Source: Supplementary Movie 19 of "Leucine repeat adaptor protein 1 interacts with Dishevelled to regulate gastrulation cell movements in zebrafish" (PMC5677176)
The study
The authors make zebrafish mutants lacking the adaptor protein Lurap1, both maternal and zygotic, and test what Lurap1, Dishevelled and JNK do in cell polarity and in convergence and extension, the movements that narrow and lengthen the embryo.

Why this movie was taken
It is one of three live movies of centrioles in notochord cells at 90% epiboly, from wild-type, maternal-zygotic lurap1 mutant and caJNK (constitutively active JNK)-overexpressing embryos. By the order of the figure panels this one should be the wild type, but its own caption does not say so. Labelled donor cells were transplanted into an unlabelled embryo. Green: centrin4-GFP, the centriole (microtubule organising centre). Red: both the nucleus (Histone2B-RFP) and the cell membrane (membrane RFP). The blue mark and line appear to be an added track of one centriole. Single panel, 30 frames. The methods give one image every 15 or 30 s for 15 or 30 min, without saying which applies here. No clock or scale bar; anterior is probably at the top.

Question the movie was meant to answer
Where does the centriole lie relative to the nucleus in a notochord cell, and does its position change over time?

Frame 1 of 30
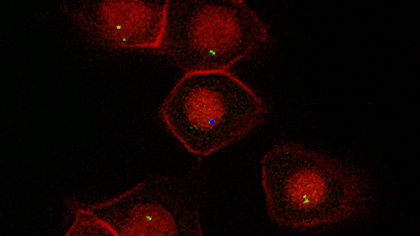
These notochord precursors are mesodermal cells in late gastrulation. Cells of this kind elongate across the midline and wedge between their neighbours, which narrows the tissue and lengthens the body axis. Wnt/planar cell polarity signalling, acting partly through Dishevelled, tells each cell which way is anterior and which is mediolateral. The centrioles sit at the core of the microtubule organising centre, usually tethered near the nucleus by microtubules and motors, so their side of the nucleus can serve as a readout of that polarity. Earlier work in zebrafish gastrulae found a posterior bias that depends on this signalling [reported in PMC4820615]. The movie asks whether such a position is held steadily or wanders.

All the labelled cells look to be in interphase, with rounded, intact Histone2B-RFP nuclei. The tracked cell is somewhat wider than long, tapering at one lateral end, and its marked centriole overlaps the nucleus's posterior rim, slightly to the lateral side, if anterior is up. The track mark hides most of its centrin signal; a faint spot about half a nuclear diameter away along the posterior side could be a partner or background. Three neighbours also carry centrioles toward the posterior side, as close pairs in two and more separated in the third, whereas the lowest cell's pair overlies the anterior part of its nucleus. Where spots overlap a nucleus, they probably lie above or below it. The bias is therefore suggestive but not uniform, and its stability is still unknown.

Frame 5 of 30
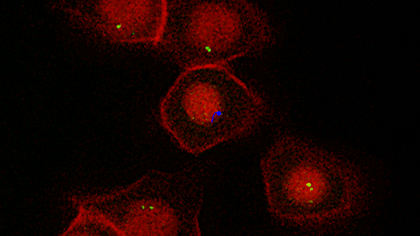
The tracked centriole has slid partway around its nucleus, from the posterior margin to the posterolateral margin, facing the cell's tapering end. Most of the shift came early, and between frames 4 and 5 it had nearly paused. Most of its anterior movement is shared: by frame 3 the nucleus had drifted forward about a seventh of its diameter. Its sideways movement is its own, since the nucleus shifted slightly the opposite way. The same nuclear and membrane image is repeated in frames 3 to 5, so the centriole's farthest lateral reach, in frames 4 and 5, is measured against a nucleus that may since have moved. It all took only one to two minutes at the stated frame rates, so the centriole is probably repositioning on its microtubules, with motors pulling at the nuclear envelope or cortex; the nucleus rolling with it attached would look similar.

Neighbours differ. The cell just anterior keeps a tight pair behind its nucleus. The posterolateral neighbour shows two centrin foci over the middle of its nucleus from frame 2, but a third stays near the posterior edge in frames 2, 4 and 5. It may therefore hold more than one centriole pair, moving in and out of focus, rather than one pair that jumped almost half a nuclear diameter between two frames. The lowest cell's pair has opened slightly near the anterior nuclear edge, though tilt through the focal plane could add to this. Nuclei remain intact, so nothing suggests mitosis.

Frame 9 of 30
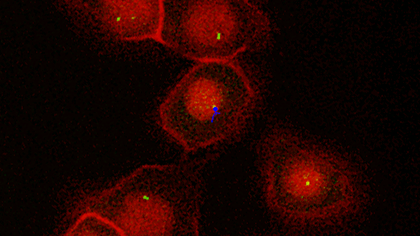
The tracked centriole has stopped travelling round its nucleus and stays tethered at the posterolateral margin, drawing back slightly from the tapering end so that it now overlaps the nuclear rim. Nucleus and centriole both shifted anteriorly by almost the same amount, so most of that part of the track is shared drift. The nuclear and membrane image repeats unchanged through frames 6 to 8, so the nuclear drift shows only as a jump at frame 9, where the comparison is sound again. The earlier sideways excursion looks more like jitter around a preferred region than a directed march to the cell's lateral tip.

The anterior neighbour is now the mobile one. Its pair, steadily behind the nucleus before, moved progressively sideways and forward over the posterior nucleus and turned nearly parallel to the body axis. By frame 9 its nucleus had moved much less, so motors pulling on microtubules, or a rolling nucleus, probably carried it.

The lowest cell's pair closed, briefly parted and closed again at the anterior nuclear edge, which favours tilt or wobble over true centriole separation. The posterolateral neighbour's brightest spots remain over its nuclear centre; its third focus shows clearly once more, in frame 6, closer to them. Centrioles thus stay near the nucleus but wander within minutes.

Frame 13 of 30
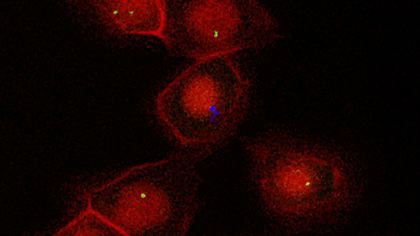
The tracked centriole keeps its place beside the posterolateral margin of its nucleus. It hopped briefly forward in frame 12 and was back by frame 13, while the nucleus stayed nearly still, so this looks like jitter on a tether, though tracking error could contribute.

The anterior neighbour's pair has come back toward the middle of the posterior nuclear margin, still lying along the body axis, so its earlier sideways move was partly reversible. In the posterolateral neighbour, nucleus and cell outline shift together, mostly in the last step, while the bright centriole barely moves and ends at the lateral nuclear edge. The nucleus may be sliding or rolling past a centriole held by cortical microtubules; tilt could look similar. The lowest cell's nucleus has moved anteriorly under its centrioles, now merged into one spot, so they overlap it more.

Relative position therefore changes through nuclear as well as centriole movement. Cell contacts also reshape: the tracked cell's flat border with its anterior neighbour becomes oblique.

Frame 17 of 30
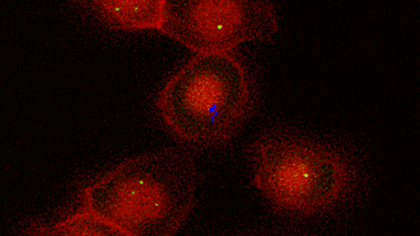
The tracked centriole remains tethered behind its nucleus, while the nucleus shifts slightly anteriorly and laterally. The centriole therefore sits closer to the posterior margin again, with only a small hop in frame 14, supporting jitter around a posterior-to-posterolateral position.

The anterior neighbour's centrioles move farther forward over the nucleus than the nucleus itself shifts. The pair closes into one spot by frames 16 and 17, probably by tilting along the viewing axis. The posterolateral neighbour's bright centriole stays at the lateral nuclear edge.

In the lowest cell, the single focus dims in frame 16, then three separate centrin foci appear in frame 17. They may be duplicated centrioles coming into focus, though satellites or an overlapping cell could contribute; its intact nucleus gives no sign of mitosis. The earlier "merged" spot may thus not have included every centriole.

The tracked cell's outline looks rounder and its anterior contact narrower, but blurred membranes suggest a changed optical section may contribute.

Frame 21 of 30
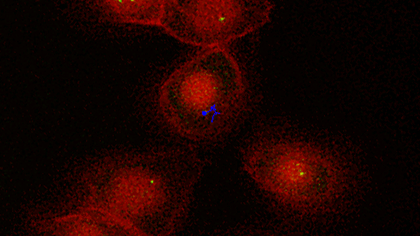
The tracked centriole returns to a directly posterior position, reversing its sideways excursion. Most of the move along the nuclear margin happens by frame 18; it then nearly stops while the nucleus slides anteriorly and slightly sideways, opening a small gap of roughly a seventh of a nuclear diameter by frame 21. If the track is right, they are not rigidly joined; probably the centriole's microtubules are anchored partly to the cortex while other forces move the nucleus. From frame 18, however, the centrin visible around the track mark is hardly above background, so the gap depends on the authors' tracking more than on a signal that can be checked.

The neighbours show no shared posterior position. The posterolateral neighbour's centriole steps outward until frame 19, then swings back over its nucleus by frame 21, so its lateral placement was temporary. The lowest cell's bright focus travels along the anterior nuclear margin to its lateral side, opposite to the nucleus's slight shift. Its other two foci fade, leaving duplication unresolved.

The tracked cell tapers toward a narrowed contact with its anterior neighbour, which moves farther forward. Adhesion may be stretching that end, although focus also changes.

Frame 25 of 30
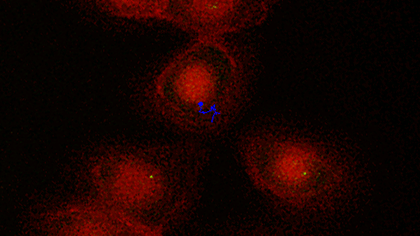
The tracked centriole starts to catch up with its nucleus, closing about half of the gap noted at frame 21. Through frame 23 both move anteriorly by a similar distance, so the gap holds; in frame 24 the centriole steps farther than the nucleus, then pauses just behind the posterior nuclear margin in frame 25. Much of the track here is therefore shared anterior drift, since neighbouring nuclei shift the same way. A pull by dynein at the nuclear envelope, or relaxing cortical tension, could restore the spacing, which would suggest a compliant tether, though the centrin signal at the mark remains faint.

The posterolateral neighbour arrives at a similar arrangement differently: its nucleus slides anteriorly while its centriole ends close to where it started, after jittering sideways, leaving the centriole toward the posterolateral nuclear edge. The lowest cell's bright focus keeps its anterolateral position, and a second faint focus shows clearly only in frame 24, so duplication stays unresolved.

The anterior neighbour moves farther forward with its centrioles, yet still appears joined to the tracked cell through a narrow, blurred contact. Posterior placement looks like a recurrent preference in the tracked cell, not a rule for all.

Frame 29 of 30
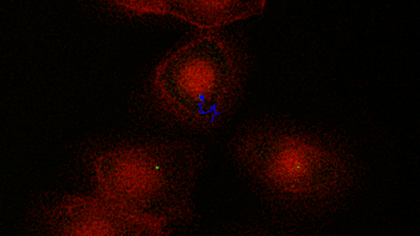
The tracked centriole and its nucleus now travel together: both shift anteriorly by about the same distance overall, mostly after frame 26, and the centriole stays at the posterior nuclear margin. The remaining gap closes by frame 28, when the mark overlaps the nuclear edge, and partly reopens in frame 29 as the nucleus moves ahead of a centriole that hardly moves. Most of this stretch of track is shared cell or tissue drift, not a change in polarity. The changing distance fits a compliant tether, although faint centrin and a blurring nuclear edge limit how finely it can be judged.

The neighbours behave differently. The posterolateral neighbour's centrioles move inward over the nucleus, mainly by frame 26, and briefly look like a close pair before dimming, so its posterolateral position was again temporary. The lowest cell's focus moves laterally away from its nucleus as both drift anteriorly.

The anterior neighbour's posterior membrane now sharpens to a point facing the tracked cell's narrowed end, consistent with a small adhesive contact under tension. Unlabelled host cells probably wedge in from either side, but they cannot be seen, and refocusing sharpens the edge too.

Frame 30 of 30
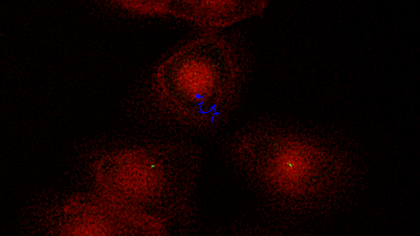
The tracked centriole finishes close to where it began, at the posterior edge of its nucleus and now more nearly straight behind it. Its last small sideways step is partly matched by the nucleus, so polarity is essentially unchanged; its centrin cannot be told from background around the mark here. The other two visible centrioles step the same lateral way, farther than their nuclei: the posterolateral neighbour's crosses over its nucleus, with faint spots beside a brighter focus, and the lowest cell's turns back toward its nucleus, partly reversing its outward move. A common direction in three separate cells suggests a shared displacement, perhaps between the centrin and nuclear exposures, though unequal distances leave room for individual movement.

The anterior neighbour's pointed membrane blurs again, so its earlier sharpening was probably mostly focus and weak evidence of tension.

Across the movie, the tracked centriole strays posterolaterally and returns, suggesting a flexible tether with a preferred posterior side. Its neighbours vary, so a dynamic bias fits better than a fixed address. One tracked cell, with genotype unstated, cannot show whether planar polarity signalling sets that bias.

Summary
In these presumed notochord precursors, the centrioles lie near intact interphase nuclei, probably held by microtubules pulled from the nuclear envelope and cortex. Thirty frames would last about 7 or 15 min at 15 or 30 s per image; 30 s fits the stated 15 min recording. Times below assume 30 s.

The tracked centriole starts at the posterior nuclear margin, slightly to one side. It slides posterolaterally by frame 5 (2 min), mostly stays there with small hops until about frame 13 (6 min), and returns directly posterior by frames 18 to 21 (8.5 to 10 min). The nucleus then pulls ahead until about frame 23; the centriole closes about half the gap by frame 25 (12 min) and the rest by frame 28 (13.5 min). The nucleus drifts anteriorly by about 0.8 of its diameter over the movie, so much of the track's net length reflects shared movement.

Two limits matter. The nuclear and membrane image is repeated unchanged in frames 3 to 5 and again in 6 to 8 while centrin updates, so relative positions there are approximate. The track mark also covers the tracked centriole, and from frame 18 little centrin shows around it, so the later path rests mainly on the authors' tracking.

Neighbouring centrioles wander more: some come to overlie the nucleus and others lie anterior or lateral to it. The tracked cell rounds up in the optical section and its anterior contact narrows, but focus loss contributes, so this is weak evidence of shape change.

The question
The movie answers partly. In the tracked cell, the centriole lies posterior to the nucleus if anterior is up. Its position does change, but within a posterior-to-posterolateral sector: about 30° from straight posterior in frame 1, 40 to 60° in most of frames 3 to 14, 25° in frame 17, and 25° or less from frame 18 on. This supports a preferred side with reversible excursions. In the two companion centriole movies, the tracked centriole lies mostly lateral to its nucleus, roughly 75 to 110° from posterior in Movie 20 and from 60° to beyond 100° in Movie 21. That contrast fits this movie being the wild type, assuming the same orientation, but it is one cell per movie.

The neighbours do not support a fixed rule: the lowest cell's bright focus moves from anterior to lateral, and the posterolateral neighbour's changes repeatedly between the nuclear centre and its lateral edge. One tracked cell, uncertain focal depth and unstated genotype prevent conclusions about Lurap1 or planar polarity.

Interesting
First, centrin spots differ among cells. The other anterior cell, beside the tracked cell's anterior neighbour, has two well-separated spots whose axis swings from nearly anteroposterior in frame 1 to mediolateral by frame 9. The posterolateral neighbour shows three foci in frames 2, 4, 5 and 6, and the lowest cell shows three in frame 17. They may be in G2 with duplicated centrosomes; the lowest cell's larger nuclear section would fit, but the posterolateral neighbour's nucleus is no larger than the tracked one. Confidence is low; z-stacks with a cell-cycle reporter and pericentriolar marker would test this.

Second, the tracked nucleus and centriole separate slightly in frames 21 to 23, then approach again, suggesting an elastic linkage. Confidence is low to moderate for the movement, because the centrin is faint there, and low for the mechanism. Microtubule imaging, with acute dynein inhibition or laser cutting between nucleus and cortex, could test it.

Third, the lowest cell's nucleus advances about 1.7 times as far anteriorly as the tracked one from frame 13, when nearly all of it is in view, closing the distance between them. It may be moving past unlabelled neighbours, or partly sliding within its own cell. Confidence is moderate for the movement; labelling host membranes and tracking all cells in 3D would separate these possibilities.

